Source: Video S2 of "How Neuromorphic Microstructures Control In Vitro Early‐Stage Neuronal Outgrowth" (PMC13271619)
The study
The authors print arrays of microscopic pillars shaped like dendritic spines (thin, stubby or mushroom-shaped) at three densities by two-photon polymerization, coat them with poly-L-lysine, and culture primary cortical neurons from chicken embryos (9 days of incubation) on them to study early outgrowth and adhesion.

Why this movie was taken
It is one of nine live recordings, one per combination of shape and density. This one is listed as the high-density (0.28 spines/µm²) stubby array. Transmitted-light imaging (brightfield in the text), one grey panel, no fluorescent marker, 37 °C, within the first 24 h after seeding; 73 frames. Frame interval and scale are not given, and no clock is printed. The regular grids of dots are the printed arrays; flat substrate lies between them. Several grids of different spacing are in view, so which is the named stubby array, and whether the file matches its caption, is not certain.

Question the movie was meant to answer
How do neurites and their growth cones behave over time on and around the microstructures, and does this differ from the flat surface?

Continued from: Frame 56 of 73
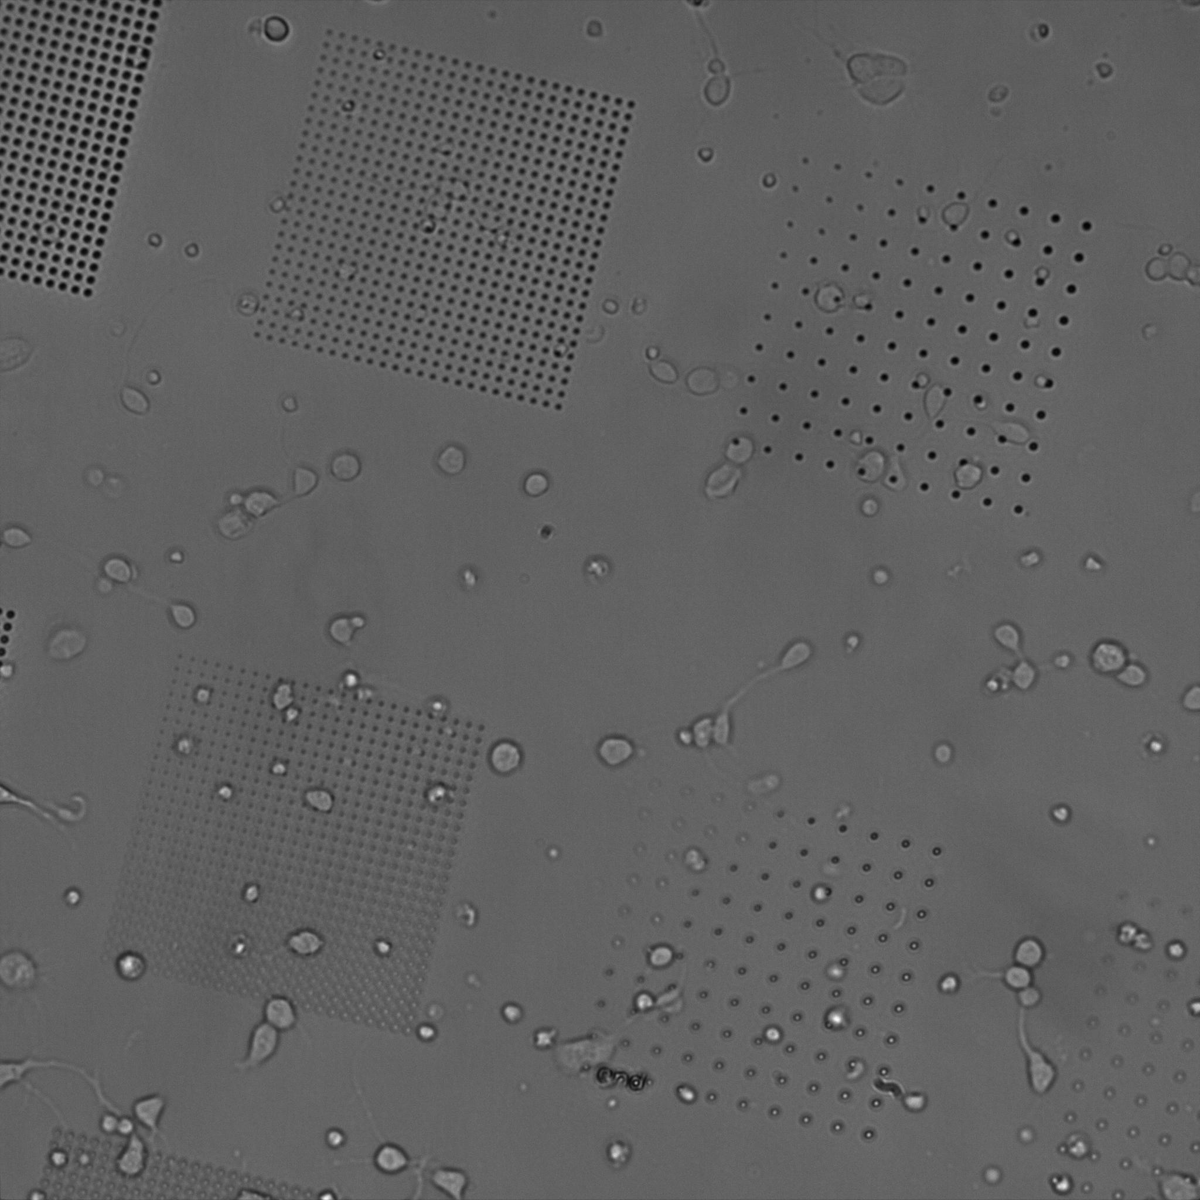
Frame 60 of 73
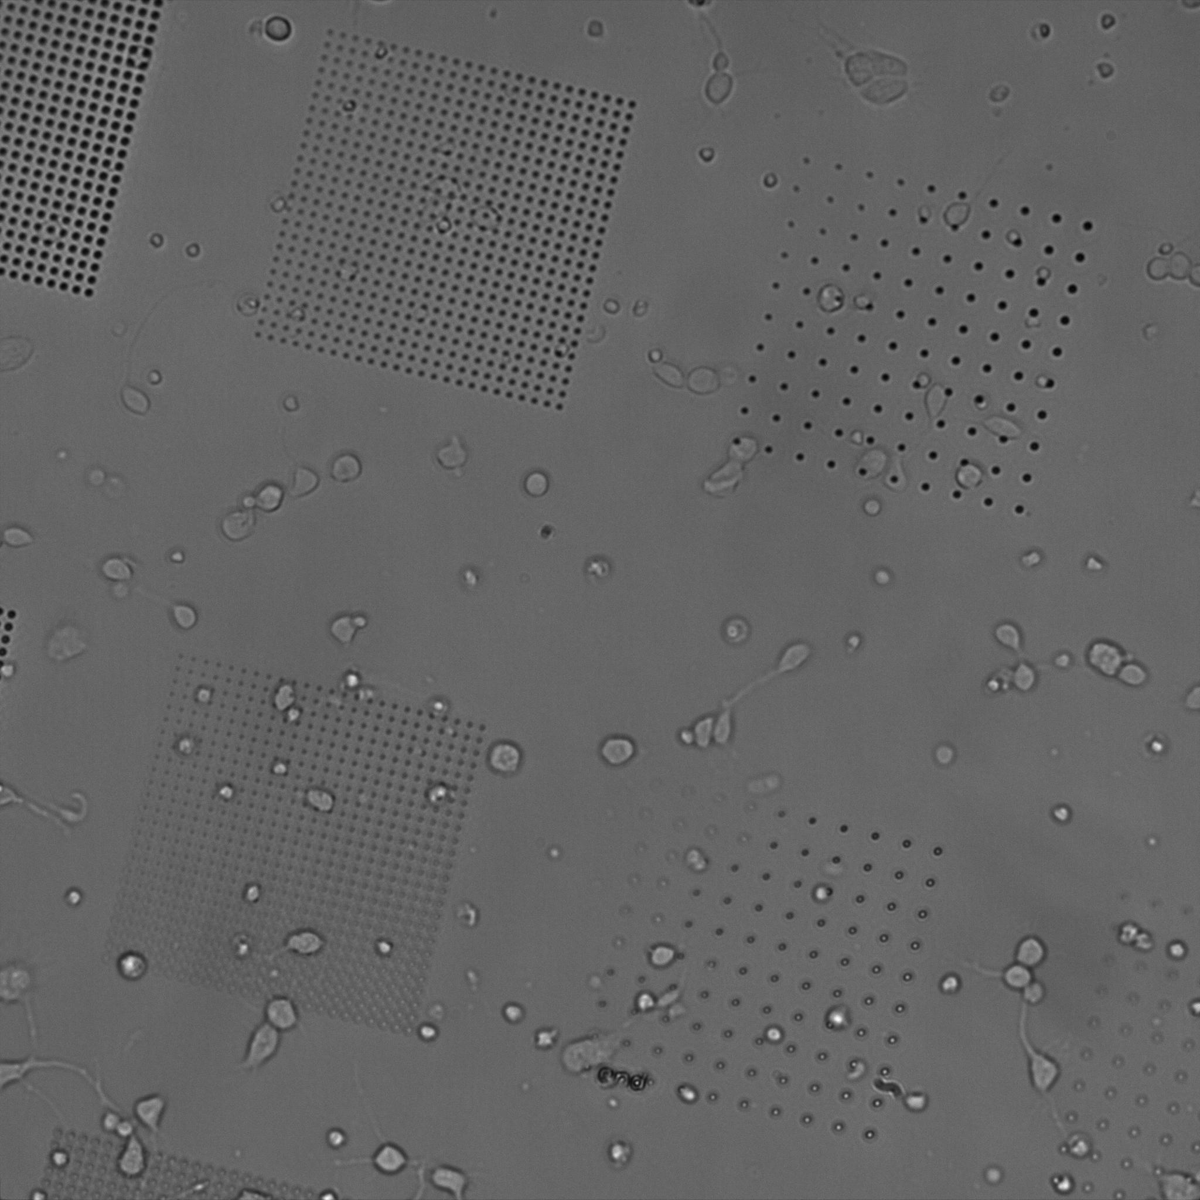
Neurons on dense relief are now as openly multipolar as some on flat ground. In the upper dense array, the touching pair carries a long process on one side and a branching one on the other, and the flattened soma beside them trails a fine process of its own. On the lower dense array, the oval soma keeps its branched process toward the edge pair and sprouts another on the opposite side, while the teardrop soma on the lowest array stays drawn toward its contacts. Dense pillars therefore permit outgrowth, although thin neurites are nearly hidden by the grid. In hippocampal neurons, first sprouts even favour the pillar side at several spacings (PMC3681759).

On flat ground, a round soma below the upper dense array has become angular with opposite tips, and the large rounded cell at the left edge has sent a thicker process down to the branched neuron's shaft. The lower soma of the lower-right bridge again extends a second neurite opposite the bridge, toward the sparse pillars. The captured soma has been drawn about a tenth closer to the twins, fitting renewed pull on their bridge. Below the upper dense array, the tapered neighbour has moved up to the linked cell, rounded and separated from its lumpy partner, consistent with traction overcoming weak adhesion. A round body appears abruptly near the twins' bridge.

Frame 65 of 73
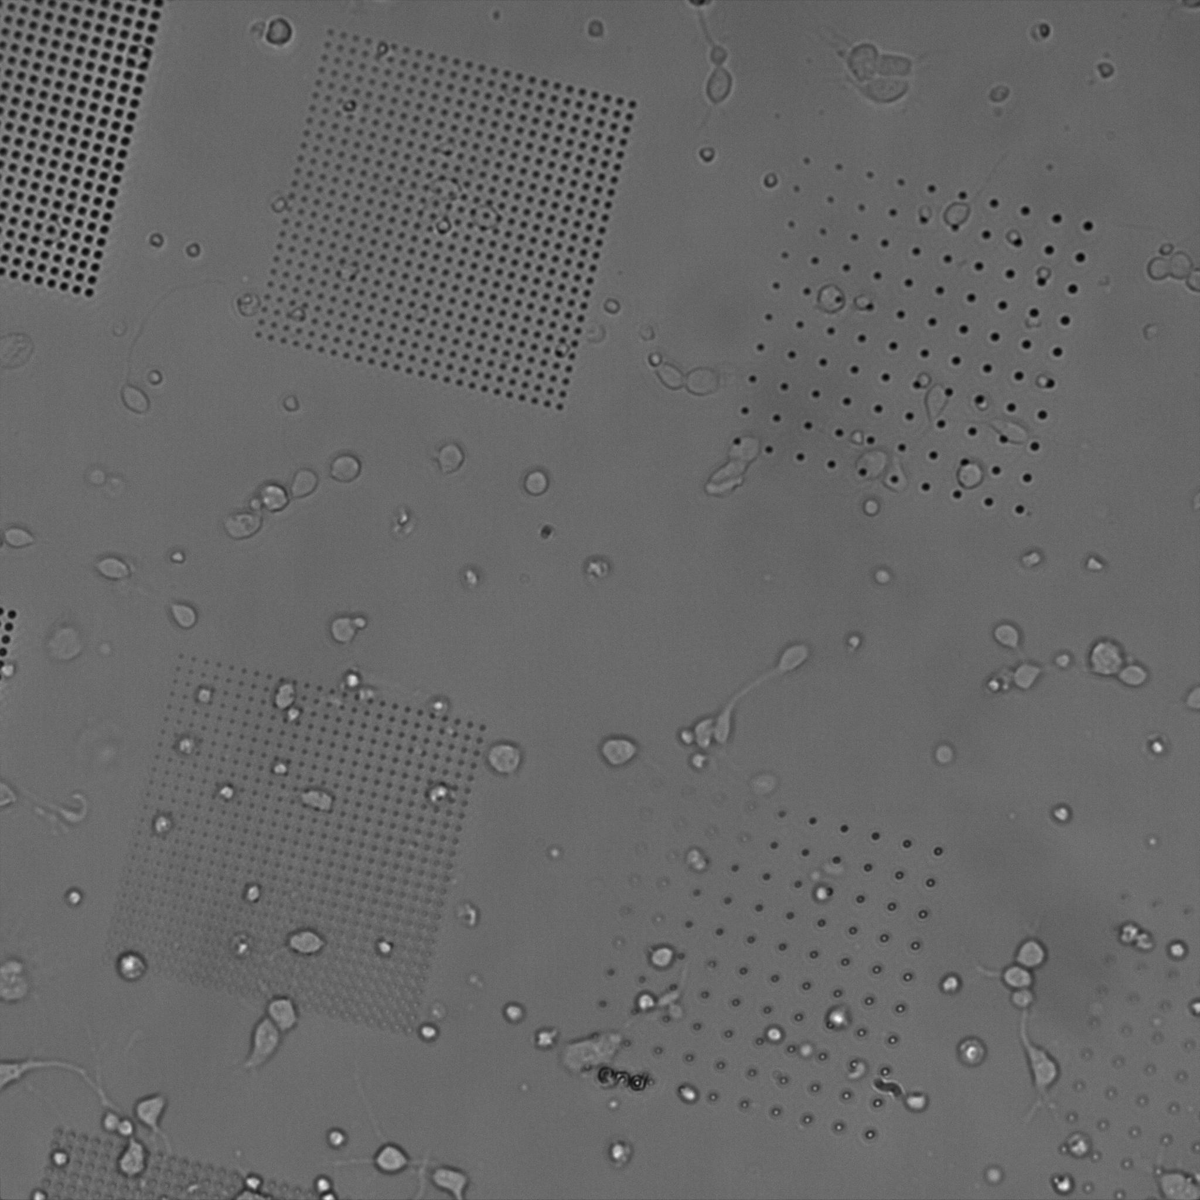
Weak tips are retracting while an old bridge is pulled apart. Left of the lower dense array, the upper soma of the linked pair moves away from its partner and elongates toward the spindle-shaped cell at the left edge, to which a thin thread already runs; the pair's own bridge, stretched by more than a quarter since it was shortest, thins and becomes ragged. That looks like a change of partner under competing tension, although the movie does not report force. On flat ground, the angular soma below the upper dense array has rounded, the large cell at the left edge has mostly withdrawn its downward process, and the lower soma of the lower-right bridge has replaced its long second neurite with short, splayed tips.

Among dense pillars the longer processes hold: the oval soma on the lower array keeps its process, fainter as focus shifts, and the cells in the upper array keep theirs. The left-edge branched neuron's thin neurite to the array corner also fades without a visible break, so defocus is as likely as degeneration. Both thick bridges persist, and on the lower-right one the docked body has shifted into line with the shaft, fitting tension. The round body by the twins' bridge soon disappears, so it had not settled firmly.

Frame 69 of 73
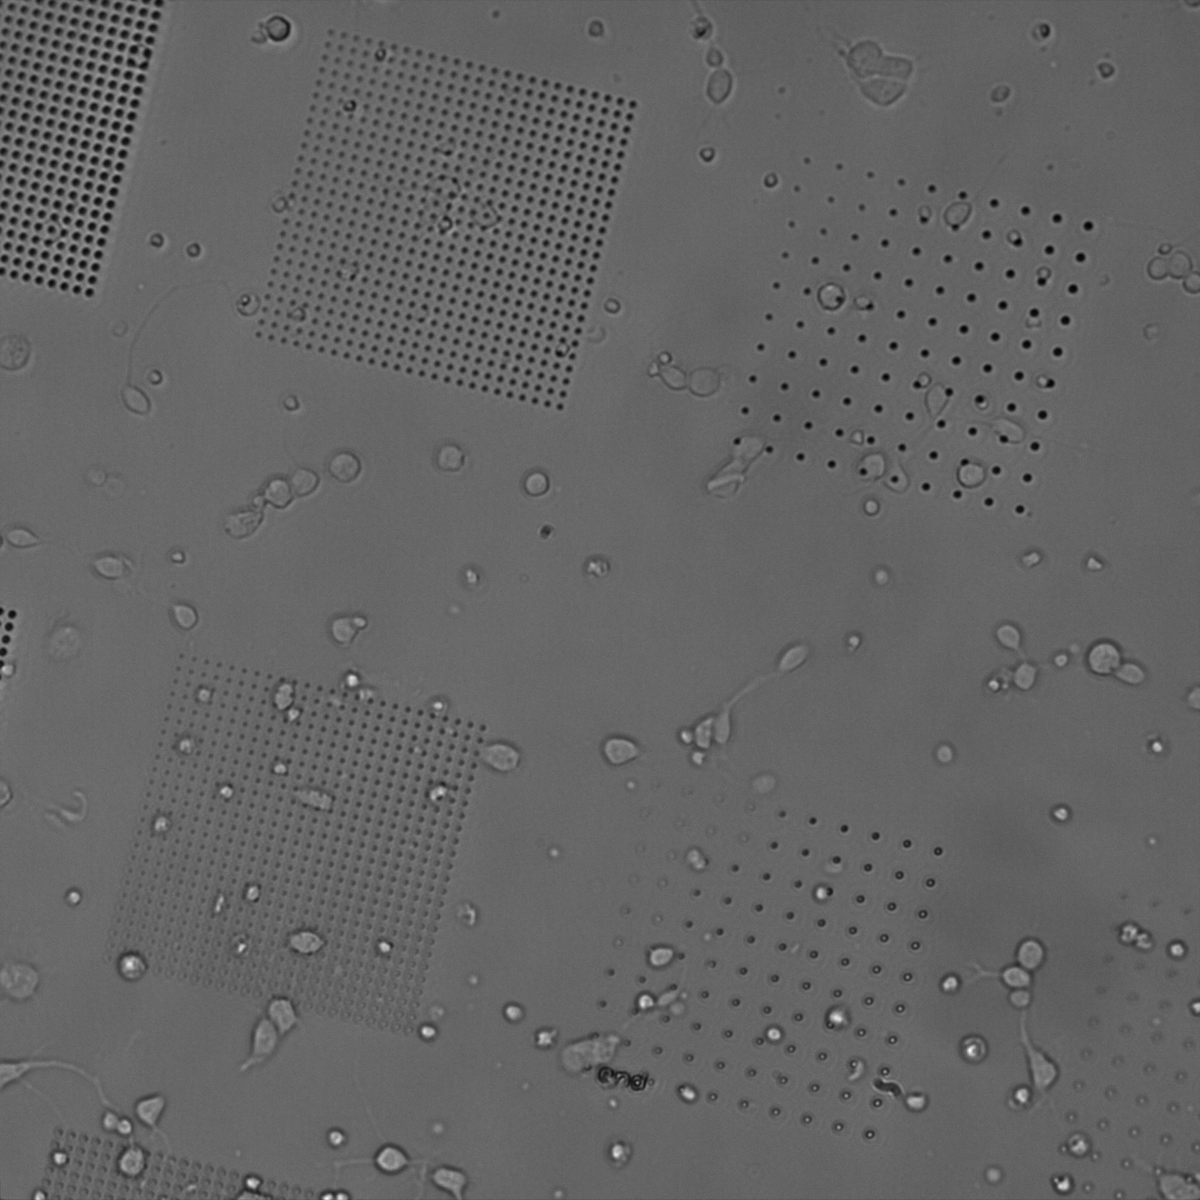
A bridge finally gives way while a neuron gains ground on dense relief. Left of the lower dense array, the pair's connection is now broken into ragged remnants beside the upper soma, leaving a stub on the lower one, after the two drew about a third farther apart than when closest. The upper soma stays elongated toward the left-edge spindle cell. Beside the lower dense array's upper-right corner, the large round soma keeps its shape at first, then shifts toward the array, elongates and overlaps the edge pillars, where it stays for the last three frames; that fits new adhesion to the pillars pulling the cell over.

At the top, a dark round body slides down the lone soma's long process toward the cell over two or three frames, probably a loosely held cell or fragment carried along the shaft. In the pair above the lower-right bridge, the side process persists and ends in a fork, as expected of an exploring growth cone. The lower bridge soma keeps splayed tips, partly hidden by a small round body that has just arrived. Cells in the upper dense array keep long, branched processes. Both thick bridges hold. The large lumpy cell near the right edge has smoothed again, fitting its reversible blebbing.

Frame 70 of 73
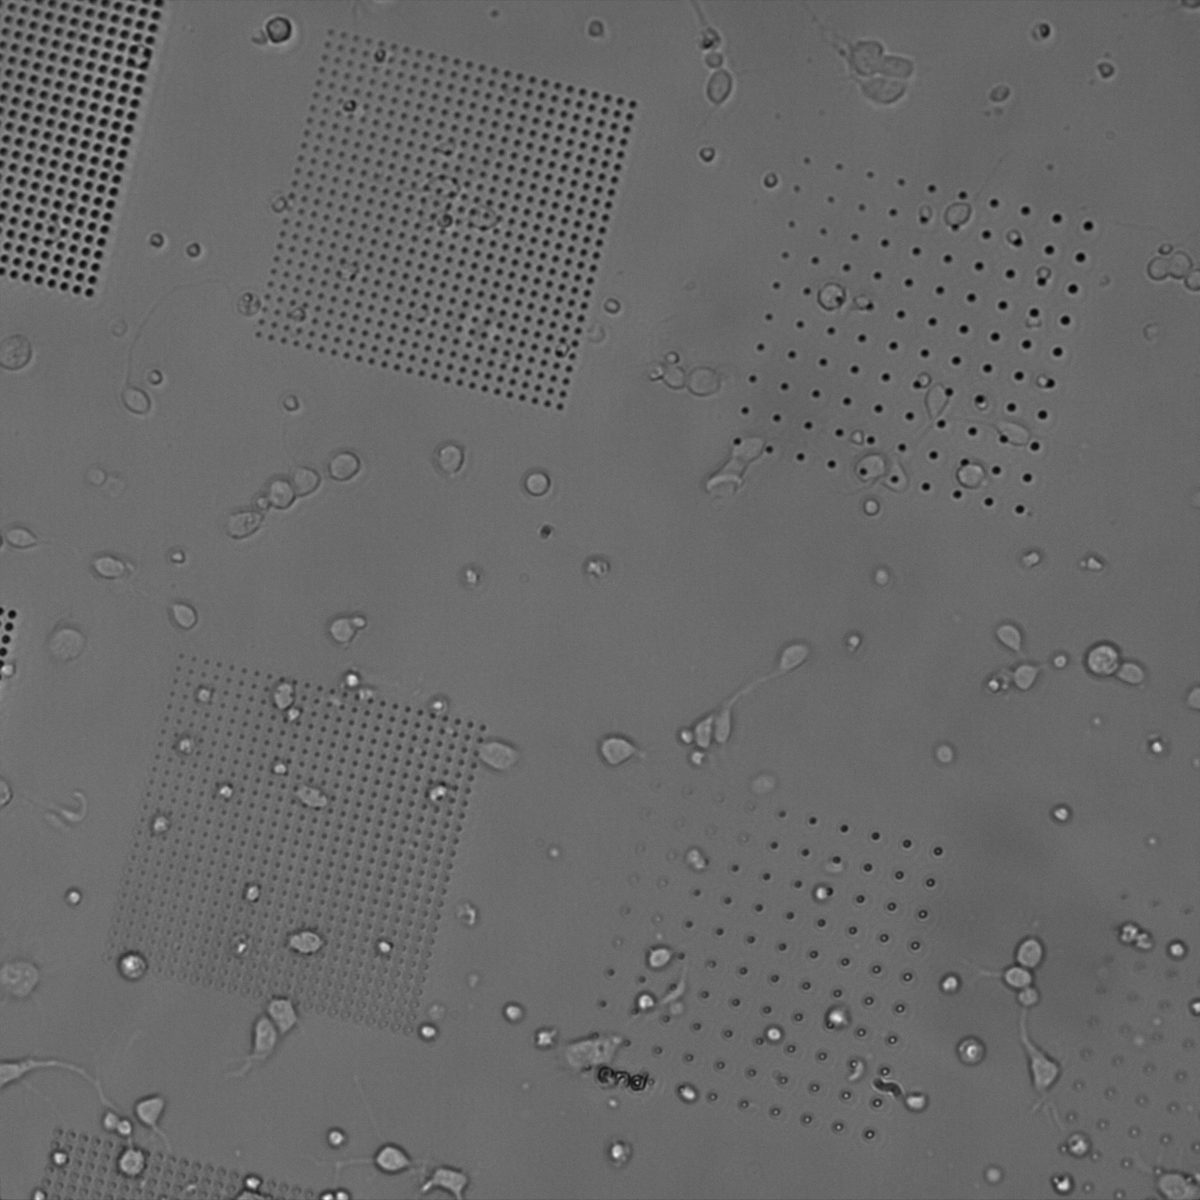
Neurons are reworking their tips within a single frame step, far faster than their shafts change. The lower soma of the lower-right bridge points its splayed fine tips away from the bridge, one now longer and reaching toward the sparse pillars. The small round body beside it has gone and was probably never firmly attached. In the pair above, the side process remains but its fork is less distinct, as expected if growth-cone branches collapse and re-form through actin turnover. In rat sensory growth cones, such fluctuations have been traced to adhesions assembling and disassembling at random (PMC4624864).

At the top, the dark body that was sliding down the lone soma's process now sits against the small body at its base, while the process stays continuous behind it. A cell among the central sparse pillars has drawn out a longer, tapered process, and the flat-ground soma near the twins has sharpened its blunt side into a short tip, so protrusion occurs on both surfaces. The large soma at the lower dense array's corner stays elongated over the edge pillars, supporting adhesion there. The top cluster remains a spread, three-celled patch with fine tips. Both thick bridges hold.

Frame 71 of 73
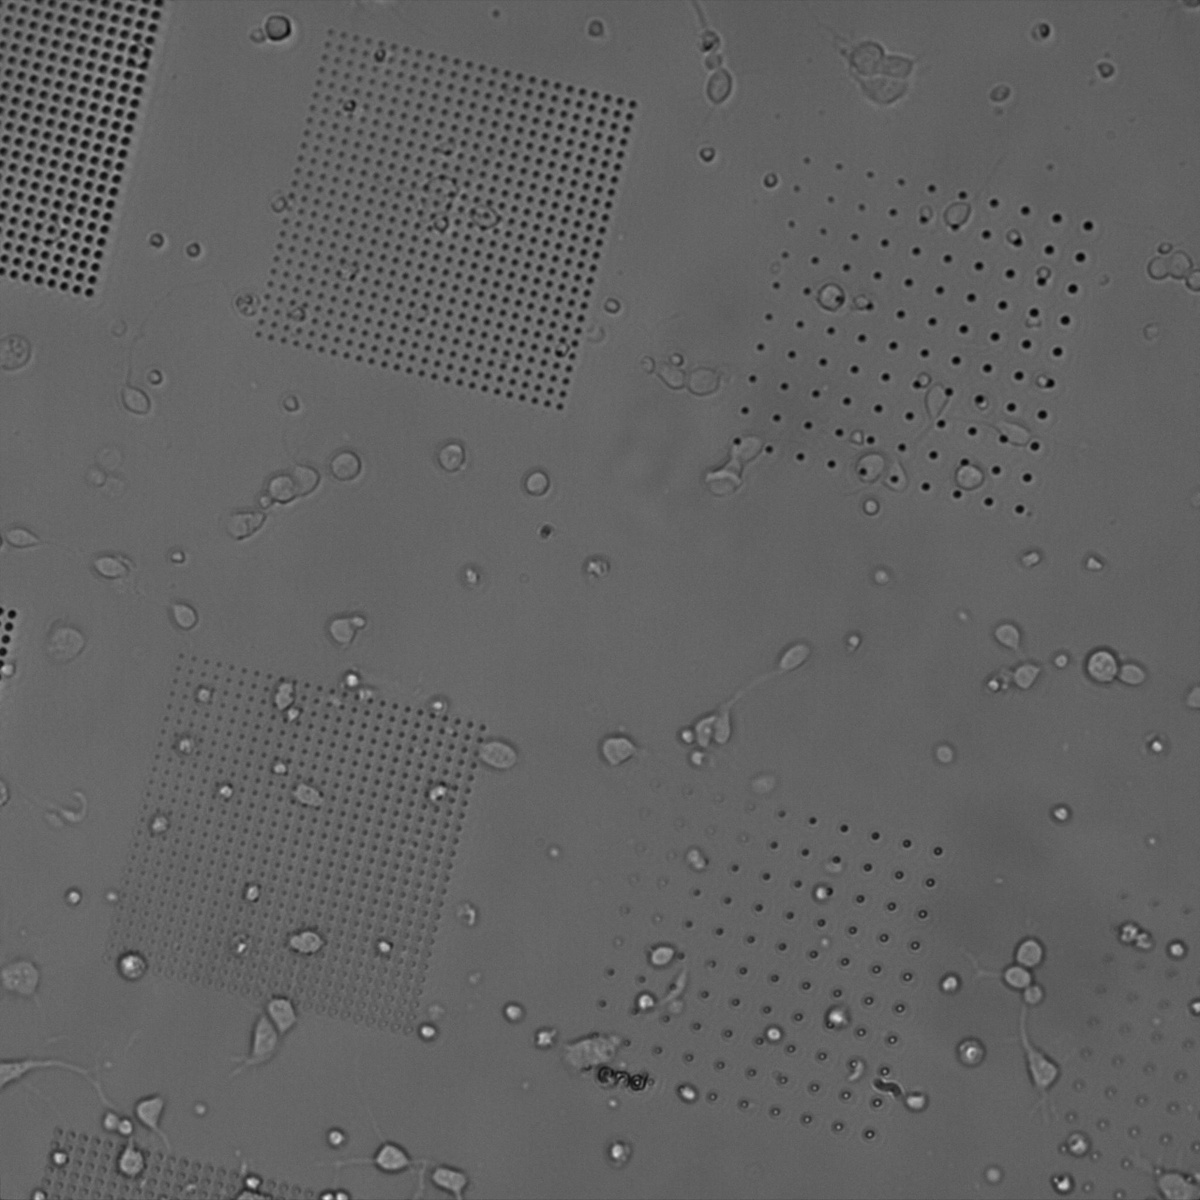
Neurons are still swapping protrusions within one frame step, and one long shaft appears poorly anchored along its length. Left of the upper dense array, the smoothly curved neurite now has a kink partway along and a fainter far arc, while its soma stays put. That suggests the shaft has slipped or slackened between attachment points, although fluid drift could also bend it.

The large cell at the left edge again has a fine downward process, so its earlier loss was not lasting. At the lower edge, the flat-ground neuron's long upward process is faint but in the same place, and its angular neighbour keeps the process it points away from the junction. The right-edge soma linked to the teardrop above it is tapering toward the small body beside the lumpy cell, so it is turning its axis. The top cluster keeps its spread outline and fine corner tips.

The lower bridge soma still bears splayed tips, shorter than a frame ago, and the soma at the lower dense array's corner stays over the edge pillars with a blunter end. The touching somata in the upper dense array keep their long processes. Both thick bridges hold.

